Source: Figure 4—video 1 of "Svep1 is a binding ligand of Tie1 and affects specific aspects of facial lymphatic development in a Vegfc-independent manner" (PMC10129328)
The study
The authors compare zebrafish embryos lacking the secreted protein Svep1 or the receptor Tie1 with their siblings, to test what each gene does in lymphatic and blood vessel development.

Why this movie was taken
It is the sibling control for matching overnight movies of svep1 and tie1 mutants; the caption does not say from which family this sibling comes. It shows the trunk of a living, anaesthetised embryo at 28°C. flt4:mCitrine (green) marks mainly venous and lymphatic endothelial cells; flt1:tdTomato (red) marks mainly arterial endothelial cells. The cells of interest are parachordal lymphangioblasts (PLs), lymphatic precursors that at 2 days post-fertilization (dpf) lie along the horizontal myoseptum, the midline level of the trunk. Arterial intersegmental vessels cross this level. Confocal time-lapse, single panel, from 2.5 to 3.5 dpf. The frame interval is not given, and no clock or scale bar is visible in the two frames seen.

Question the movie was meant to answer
What do PLs do over this day in a sibling embryo: do they move, in which direction, and how do they relate to nearby vessels?

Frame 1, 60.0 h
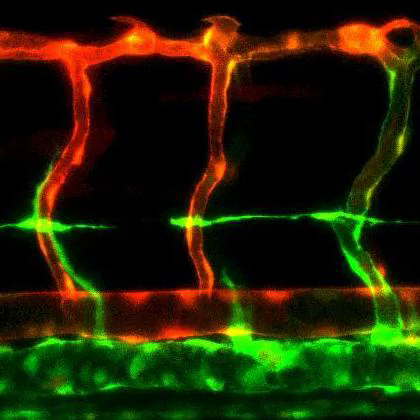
Lymphatic precursors have reached the horizontal myoseptum and are still stretched along it, so this sibling is poised between arrival and the next migration. In zebrafish generally, Vegfc signalling through Flt4 drives secondary sprouts out of the cardinal vein. Some sprouts join existing intersegmental vessels and turn them venous, while others supply PLs, which later leave the myoseptum along arterial intersegmental vessels to build the trunk lymphatics.

Both outcomes appear here. Two intersegmental vessels are rich in flt1 and rise from the dorsal aorta, so they are arterial. The third is outlined mainly by flt4 and runs down to the cardinal vein, with weak flt1 that probably remains from its arterial origin. PL bodies sit where each vessel crosses the myoseptum, and fine processes extend along it, one nearly bridging two segments. A thin flt4-positive strand links the vein to the first PL, and another short sprout is just crossing the aorta, so sprouting or its remodelling is unfinished. Beside the first artery, flt4 signal already reaches a little above the myoseptum, perhaps an early dorsal extension.

The movie will test whether PLs leave, which way, and whether they follow arteries, giving the baseline for the svep1 and tie1 mutants.

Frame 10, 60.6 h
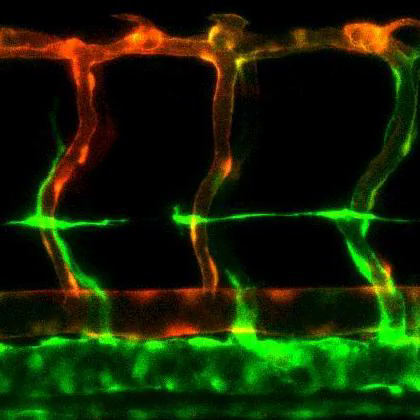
The first PL group is exploring dorsally while its cell body remains anchored at the myoseptum. This strengthens the earlier suggestion of a dorsal extension: the flt4-positive process runs up the side of the first artery, and its thin tip now reaches well above its former end. The lower part follows the artery, but the tip continues straight where the vessel bends away, so contact along its whole length does not seem to be required. Such a fine tip is probably actin-driven and testing for guidance cues; it is not yet a migrating cell.

The PL at the second artery has also put out a short dorsal spike from its free end, while its long process toward the third vessel persists. The venous sprout over the aorta looks stronger but has gained little height. Both arteries keep their shape, and flt1 dims across arteries and dorsal vessel alike, more likely from imaging than lost arterial identity.

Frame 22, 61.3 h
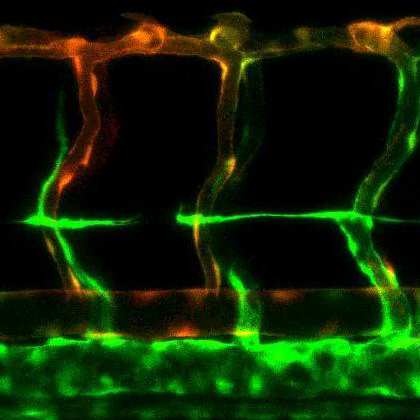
The first PL is building up its dorsal extension rather than withdrawing it, so what began as a probe is becoming a stable leading process. The tip forked briefly, then resolved into one faint filament that gained only a little height. Meanwhile the shaft beside the artery thickened and brightened, probably as cytoplasm and membrane moved in. The cell body is still at the myoseptum, so this is not yet migration. The straight tip still stands apart from the bending artery. The PL at the second artery keeps its dorsal spike but does not lengthen it.

In the venous sprout, flt4 signal shifts from the base toward a thicker leading end above the aorta, with little gain in height, suggesting that cell material is moving forward. On the venous intersegmental vessel, a thick wall cell flattens and paired walls become clearer near the vein, consistent with lumen remodelling. The faint flt4-positive outline behind the second artery is probably a deeper vessel entering focus, not a new PL branch.

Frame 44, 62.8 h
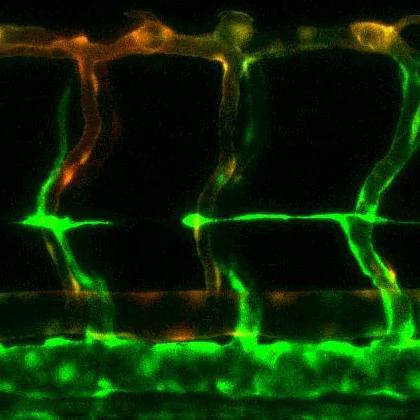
The first PL is shifting its investment from the myoseptum to the dorsal route. Its process toward the second artery retracts, mostly midway through the interval, while the cell body thickens and the dorsal process fills with flt4 signal almost to its tip. The upper part of the strand to the vein thins over the same period, its bright material withdrawing up toward the PL, so both the strand and the retracted process could be feeding the body and its dorsal arm. The strand still links the PL to the vein and the body stays at the myoseptum, so migration has not begun. The tip gains little height but now curves toward the artery, so the earlier separation may be only partial.

The PL at the second artery loses its dorsal spike, which was therefore only a probe, and its free end rounds up late. This may be retraction or pre-division rounding; no division is visible. In its long process, a swelling beside the venous vessel moves off toward the second artery from about 62.2 h, suggesting that a cell body or its contents are travelling along the myoseptum.

The venous sprout stalls just above the aorta. On the venous intersegmental vessel, wall cells keep flattening around a clearer lumen.

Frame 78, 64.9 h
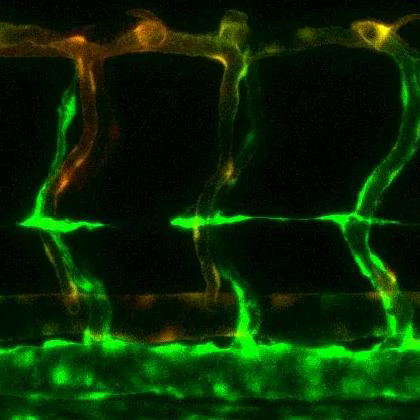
The first PL group has moved from sending out a process to moving cell mass along it. Late in the interval, a thick flt4-bright swelling gathers near the dorsal end, and its thin tip now bends to the artery just below the dorsal vessel. This could be a nucleus and surrounding cytoplasm travelling up, or only a cytoplasmic bulge; without a nuclear marker they cannot be separated. The contact supports the artery as a guide, although the shaft still cuts across its bend. A substantial body stays at the myoseptum, while the strand to the vein thins, probably as that link loosens.

The rounded PL end at the second artery spreads past the vessel toward the first PL without dividing, so pre-division rounding now looks unlikely. The swelling in its long process moves to that artery, leaving only a thread toward the venous vessel. Cell mass is therefore gathering at an artery, but with no dorsal exit yet.

The venous sprout remains stalled above the aorta.

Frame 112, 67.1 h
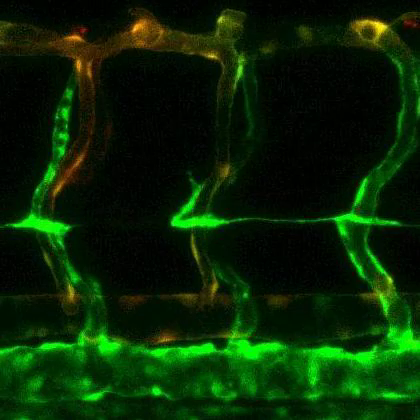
The first PL group is sending a second cell mass up the artery while its leading cell probably divides. A bright swelling leaves the body at about 65.8 h and climbs close behind the first by 66.6 h. Meanwhile the leading swelling sinks from its former height, loses its fine tip and rounds into a two-lobed mass at 66.6 h, then re-spreads to the top of the artery by 67.1 h with two bright centres. Brief rounding, constriction and re-spreading fit a division better than a mere pause, although no nuclei are marked. Dark pockets inside it may be vacuoles or early lumen spaces. At the myoseptum its process toward the second artery shortens, while the strand to the vein persists.

The second PL begins its own dorsal exit. From about 65.5 h a thin process leaves its free end, forks at the tip, then thickens quickly by 67.1 h. Unlike the earlier spike, it is gaining cell material, probably becoming a leading process.

The venous sprout is lost: its solid signal breaks into beads and disappears between 65.5 and 66.3 h, by retraction or fragmentation. The dim hollow outline that remains was already visible along its edge, so it is probably a deeper vein rather than a lumen opening in the sprout.

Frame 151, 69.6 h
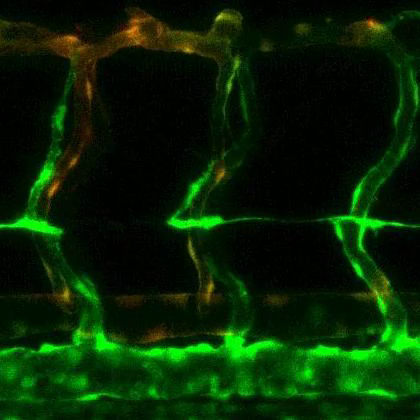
The second PL turns its probe into an artery-guided leading process. Its forked tip searches until about 68.0 h, then reaches the artery by 68.3–68.5 h, and the fork resolves. The process was already thickening before this contact, and flt4 signal then extends along the vessel to its bend. Arterial cues such as Cxcl12b, which arterial endothelium reportedly secretes to guide lymphatic cells (PMC9042226), could stabilise one branch. The body stays at the myoseptum, while its thread toward the venous vessel fades midway.

In the first PL group, the two bright centres draw steadily apart until about 68.8 h. The upper one stays near the top of the artery, while the lower one sinks and meets the mass that climbed behind it by about 69.0 h. This favours a completed division, but a thin bridge remains and cell borders are unresolved.

The faint outline where the venous sprout stood does not change, as expected of a deeper vessel. In the first strand, bright material shifts toward the vein from about 68.8 h, leaving the part near the PL dim but unbroken. On the venous intersegmental vessel, wall signal extends dorsally to the myoseptum, suggesting endothelial rearrangement.

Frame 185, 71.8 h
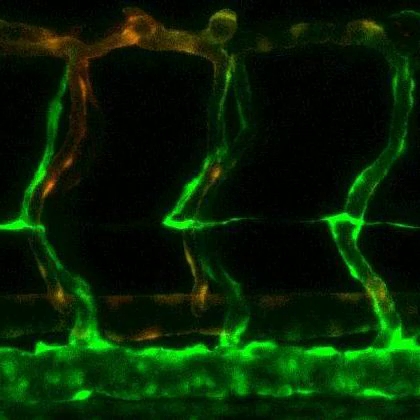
Both PL groups are reorganising their cell mass at the myoseptum, but in different directions. At the second artery, the thick part beyond the vessel draws in between about 69.9 and 70.7 h to a thin trailing process, and flt4 signal concentrates where the PL turns dorsally. Its leading process gains only slightly beyond the arterial bend, with the main swelling along it creeping up to just below that bend, so the rear is reorganising faster than the front advances.

At the first artery, the PL's blunt end thins and retracts late, while the strand to the vein brightens from its upper end downward from about 70.9 h. Some of this material therefore probably moves ventrally into the strand, so the shrinkage is not clean evidence of dorsal departure. Its dorsal cord is slender and continuous almost to the dorsal vessel, with two swellings still spaced along it, fitting two or more cells elongating on the route.

Near the venous vessel, the PL process on the far side also thins late, perhaps as its contents shift toward that vessel. Paired walls near the base of the lost venous sprout lie along the deeper vein's outline. Flow cannot be judged here.

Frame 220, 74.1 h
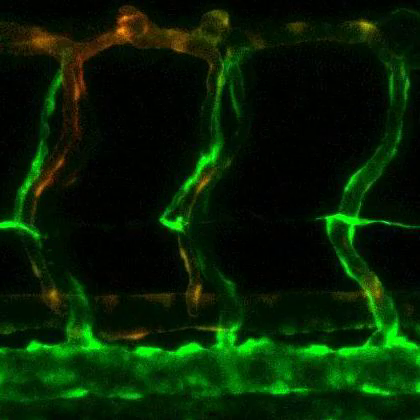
The second PL group sends a second cell mass up the artery, its real start of bulk migration. A flt4-rich swelling leaves the myoseptum at about 72.4 h and climbs until it meets the earlier climber, which has waited just below the bend, by about 73.4 h. By 74.1 h one mass has moved past the bend while another remains where the first was. Either the newcomer overtakes, or it replaces a climber that it releases; the signals merge, so these cannot be told apart. Ahead of it, flt4 signal strengthens along the upper artery and rounds its top by about 74.0 h, probably a thin leading process, although a deeper vessel overlaps it. The rear process toward the venous vessel breaks midway and shrinks to a short knob by 74.0 h.

The first PL group loses its visible venous link. flt4-positive material bunches on the strand by 73.0 h, beads and turns ragged by 73.7 h, and by 74.1 h the upper half is gone, leaving a dim stump on the vein and a short tail on the PL. Retraction, pruning or fragmentation of a dying cell would explain this. Its dorsal cord slims without gaining height.

The PL at the venous vessel reaches briefly toward the second artery at 73.2–73.7 h, then withdraws, with no dorsal exit.

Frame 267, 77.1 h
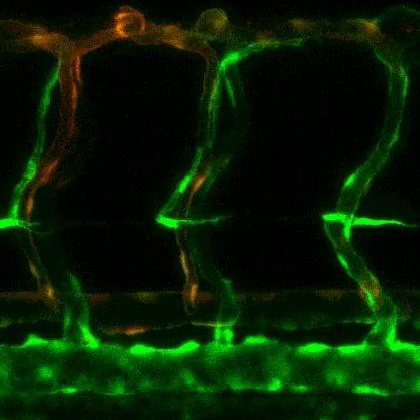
The leading mass of the second PL group completes its run up the artery and turns along the dorsal vessel, the clearest cell-body migration in this movie. It is compact just above the arterial bend at 74.3–74.6 h, climbs steadily, and reaches the top by about 76.6 h. A thin front already runs beneath the dorsal vessel ahead of it and extends toward the third segment, so the process leads and the cell mass follows. In zebrafish generally, this route builds the dorsal longitudinal lymphatic. The moving mass makes a PL likelier than the deeper vessel's wall, though the two overlap.

A second flt4-rich portion stays between the myoseptum and the bend, joined to the first only by a thin link. This probably means at least two cells, one advancing and one staying behind. The rear also sends a fresh process toward the venous vessel from about 75 h.

In the first PL group, movement reverses. A swelling separates from the lower cord at about 76.2 h and slides down to the myoseptum by 76.7 h, while the rest stays along the artery without climbing. Its leftover tail thins into fine forked filaments. The PL at the venous vessel thickens along the myoseptum, still without dorsal exit.

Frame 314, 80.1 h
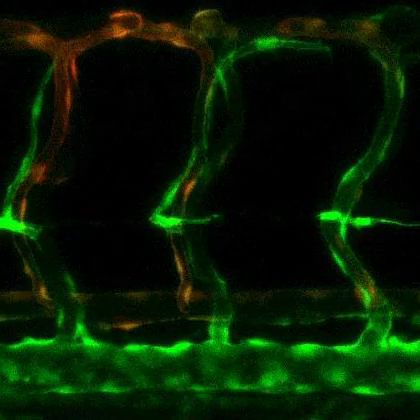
The second PL group is now extending its lymphatic route along the dorsal vessel, changing from climbing to lengthwise migration. Its bright flt4 mass clears the arterial corner by about 78.1 h, then advances steadily toward the third segment. The front reaches farthest around 79.6 h, then mostly holds, broadening into two fine edges. A thinner flt4-positive trail still joins the mass to cells along the artery, consistent with collective migration, though cell borders are unresolved.

The first PL group regrows processes at the myoseptum. A fan of fine tips emerges past the artery, forks by 78.6 h and repeatedly reshapes, partly pointing ventrally. In zebrafish generally, other PLs migrate ventrally to form the thoracic duct, but this is still only probing. Its dorsal cord gains no height.

At the venous vessel, the PL gathers into a compact swelling beside it, leaving a thinner process along the myoseptum. This redistributes cell contents without a dorsal exit, again consistent with arterial preference.

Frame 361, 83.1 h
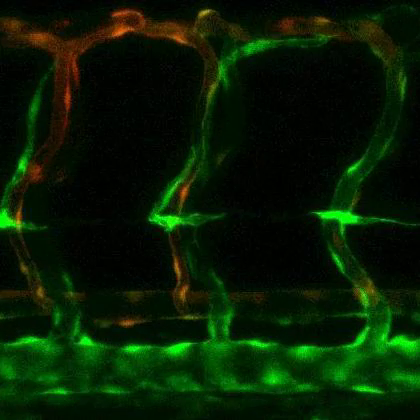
The second PL group has paused its advance along the dorsal vessel and is spreading out over the route it already covers. Its flt4-bright mass flattens into a longer band whose centre slips slightly back toward the second artery after about 81.1 h, while the front presses up against the dorsal vessel but gains almost no length. Paired edges near the front could mean early tube formation or simply a flattened cell. The trailing portion keeps its link up the artery, while its process along the myoseptum broadens and splits.

At the first artery, the probing fan holds until about 82.6 h, then collapses to one thin filament, so no ventral exit follows. Its dorsal cord thins near the top while flt4 signal gathers lower down, suggesting that material is shifting back rather than climbing.

At the venous vessel, two PL swellings merge by about 81.6 h as the farther one draws in. A fine spike then reaches toward the second artery, perhaps seeking an arterial guide.

Paired walls near the vein, where the second sprout once stood, become clearer. They line up with the deeper vein's outline, so a lumen forming in the lost sprout itself is unlikely, and flow remains unseen.

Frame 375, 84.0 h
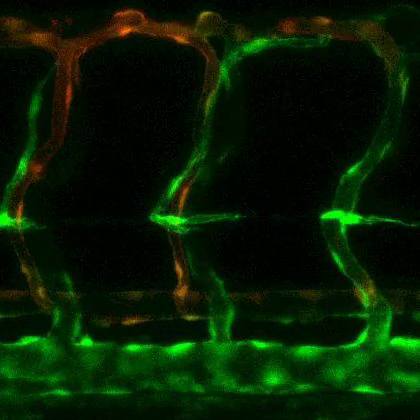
The second PL group keeps its dorsal route while its rear still explores the myoseptum. The process toward the venous vessel lengthens, mostly by 83.7 h, and sharpens to a fine tip. A thin ventral branch withdraws by 83.4 h, and a short ruffled fringe then persists beneath the body, so ventral probing again leads to no exit. Along the artery, flt4 signal gathers into a denser patch between the myoseptum and the bend, perhaps a trailing cell shifting its contents. The front beneath the dorsal vessel holds still, its paired edges persisting, which slightly favours early tube formation over a passing shape change.

The PL at the venous vessel withdraws its spike by 83.4 h, so that was a transient probe. The first PL's dorsal cord gains no height.

By 3.5 dpf, both PL groups beside arteries have extended dorsally along them, one reaching the dorsal vessel and turning, while the PL at the vein-connected vessel has stayed. This fits arterial guidance, though three vessels cannot prove it.

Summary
In zebrafish trunk development, venous-derived endothelial cells either join intersegmental vessels or supply PLs. These PLs later leave the myoseptum to build trunk lymphatics. This sibling starts at 60.0 h with PLs stretched along the myoseptum beside two arteries and one vein-connected vessel.

The first PL group has a dorsal process well up its artery by 60.6 h and moves cell material into it by 64.9 h. A second mass follows at 65.8 h, and the leading one rounds at 66.6 h and parts in two, probably a division. The cord reaches nearly to the dorsal vessel but then stops gaining height, and one swelling slides back to the myoseptum at 76.2–76.7 h. Its strand to the vein breaks at about 73–74 h.

A swelling leaves the venous vessel's side at about 62.2 h and joins the second group at its artery by about 66.5 h. That group sends up a process from about 65.5 h, and a first mass climbs to just below the arterial bend. A second mass leaves the myoseptum at 72.4 h and meets it, and one mass goes on to the top by 76.6 h. It turns along the dorsal vessel and advances until about 80 h, its front some two-thirds of the way to the third vessel, then holds.

Another PL portion stays at the venous vessel. Both venous sprouts seen under the arteries are lost, revealing a dimmer, probably deeper vein.

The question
PLs do move, mainly dorsally and along arteries, and also along the myoseptum toward an artery. The frames at 62.8 and 69.6 h show leading processes beside the first and second arteries. The 77.1 and 84.0 h frames show the second group turning along the dorsal vessel and extending toward the third segment. Ventral probes withdraw, and no ventral exit is seen. PL material at the vein-connected vessel makes no dorsal exit there through 84.0 h.

The movie therefore answers direction and vessel association clearly for these PLs. It answers only partly whether arteries guide them, because three vessels show association rather than need. Cell numbers are unresolved, the one division is probable only, and a deeper vessel overlaps part of the second route.

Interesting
1. Both neighbouring sprouts from the vein disappear, the second at 65.5–66.3 h and the upper strand of the first at 73.2–74.1 h, each turning beaded first. Sprouts or links may be pruned as PLs depart. I am confident of the losses, moderately confident that the remaining outline is a deeper vein, and unsure whether cells retract or die. Single focal planes, tracer injection and a death marker would test this.

2. In the second group, the mass that reaches the dorsal vessel emerges only after a late-leaving mass meets the earlier climber at about 73.4 h. The newcomer may overtake, or its arrival may release the first. My confidence is high that two masses meet and low on which one leads. Nuclear and junction markers, with photoconversion of single cells, would show this.

3. The first group starts earlier and probably divides on the artery, yet stalls and returns a swelling to the myoseptum, so starting first does not ensure arrival. This is one example and my confidence in the division is moderate. A nuclear reporter would test it, and mural cell imaging could show whether local cues differ, since mural cells promote this migration in other embryos (PMC9042226).

